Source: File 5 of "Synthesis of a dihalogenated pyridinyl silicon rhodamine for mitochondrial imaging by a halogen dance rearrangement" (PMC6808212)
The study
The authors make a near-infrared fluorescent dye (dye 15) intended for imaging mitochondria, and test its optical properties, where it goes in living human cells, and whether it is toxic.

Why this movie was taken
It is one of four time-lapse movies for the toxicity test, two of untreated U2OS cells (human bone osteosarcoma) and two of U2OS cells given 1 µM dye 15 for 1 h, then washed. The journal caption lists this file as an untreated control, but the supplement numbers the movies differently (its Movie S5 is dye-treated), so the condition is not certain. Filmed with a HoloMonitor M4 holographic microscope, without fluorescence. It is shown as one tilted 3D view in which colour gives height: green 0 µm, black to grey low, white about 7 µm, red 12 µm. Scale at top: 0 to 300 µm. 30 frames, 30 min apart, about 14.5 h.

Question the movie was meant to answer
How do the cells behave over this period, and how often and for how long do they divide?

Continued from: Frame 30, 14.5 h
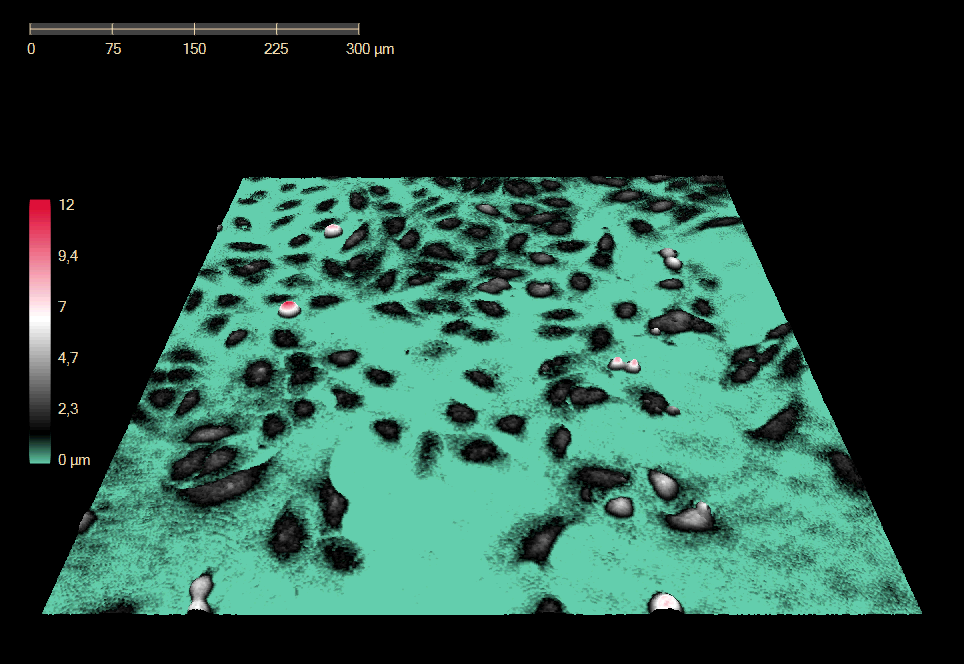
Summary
U2OS cells alternate between spread interphase, when they crawl on integrin adhesions as low mounds of about 2–4 µm, and mitosis, when adhesions loosen and the tightened actomyosin cortex makes a ball of about 8–12 µm. This height also reflects optical density. Divisions run throughout: the first clear one finishes at 2.0 h, and others recur until 14.5 h, when several cells are tall or paired. A typical cell rounds within one 30 min sample, furrows in the next and flattens soon after, probably as cortical tension falls and adhesions re-form. Daughters and migrating cells partly fill the middle ground, leaving more cells there by 14.5 h than at 0 h.

Some cells depart from this. A far-left ball, rounded by 4.5 h, stays tall until it becomes two bodies at 13.0 h, and a compact foreground cell never divides. Small bodies suggest occasional death or debris, without widespread loss.

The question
Partly answered. The cells stay attached, crawl, reshape and keep dividing. I followed roughly 35 probable divisions among about 100 cells, and they become more frequent: about eight reach the two-body stage by 7.0 h and the rest follow. About two dividing sites are visible at 6.0 h, three at 9.5 h and six at 12.0 h. The cause is unknown; a growing population, partial synchrony or recovery from handling could each contribute. Most divisions lasted about 1–1.5 h from rounding to flattening; 6.5–8.0, 11.0–12.0 and 13.5–14.5 h are good examples, while 4.5–13.5 h shows the long exception. Sampling every 30 min blurs these times, crowding hides daughters, and 14.5 h is shorter than a usual U2OS cycle, so no cycle length follows. Cells in the paper's other three movies also keep dividing. Rounded cells become more common late in the two listed as dye-treated and not in the one listed as control, but single fields vary too much for this to reveal the condition here. With treatment uncertain, dye toxicity cannot be judged from this movie.

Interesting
One cell stays rounded for about 8 h while others divide normally, including, probably, the flat neighbour touching it. A few unattached chromosomes may hold its spindle checkpoint active, and its low, lobed end could be division or slippage. I am confident of the delay, not its cause. Histone and tubulin reporters, with checkpoint (MPS1) inhibition, would test this. In other human cells, long mitosis can arrest daughters through 53BP1, USP28 and p53 [PMC4946878]. U2OS cells did not arrest in G1 after a 4 h mitotic delay, and removing their mutant p53 phosphatase (PPM1D, also called WIP1) did not restore that arrest [PMC12316910]. Following the daughters would show whether an 8 h delay is also tolerated.

Two cells near the right margin, tethered until 9.5 h, round up almost together by 10.5 h and leave four low bodies by 13.5 h. They may be sisters with inherited cell-cycle timing; such correlations are known in other human cancer cells [PMC7018508]. I am fairly confident that both divided, but not that they are sisters. Longer lineage tracking with a FUCCI reporter would test it.

A small tall body sits against one right foreground cell from 3.0 h, touches its neighbour by 6.0 h and stays with that neighbour until 14.5 h. Passing between cells fits sticking debris or an apoptotic fragment better than a piece retained by one cell; slow engulfment by the second remains possible. Membrane, annexin V and lysosome labels would distinguish these.

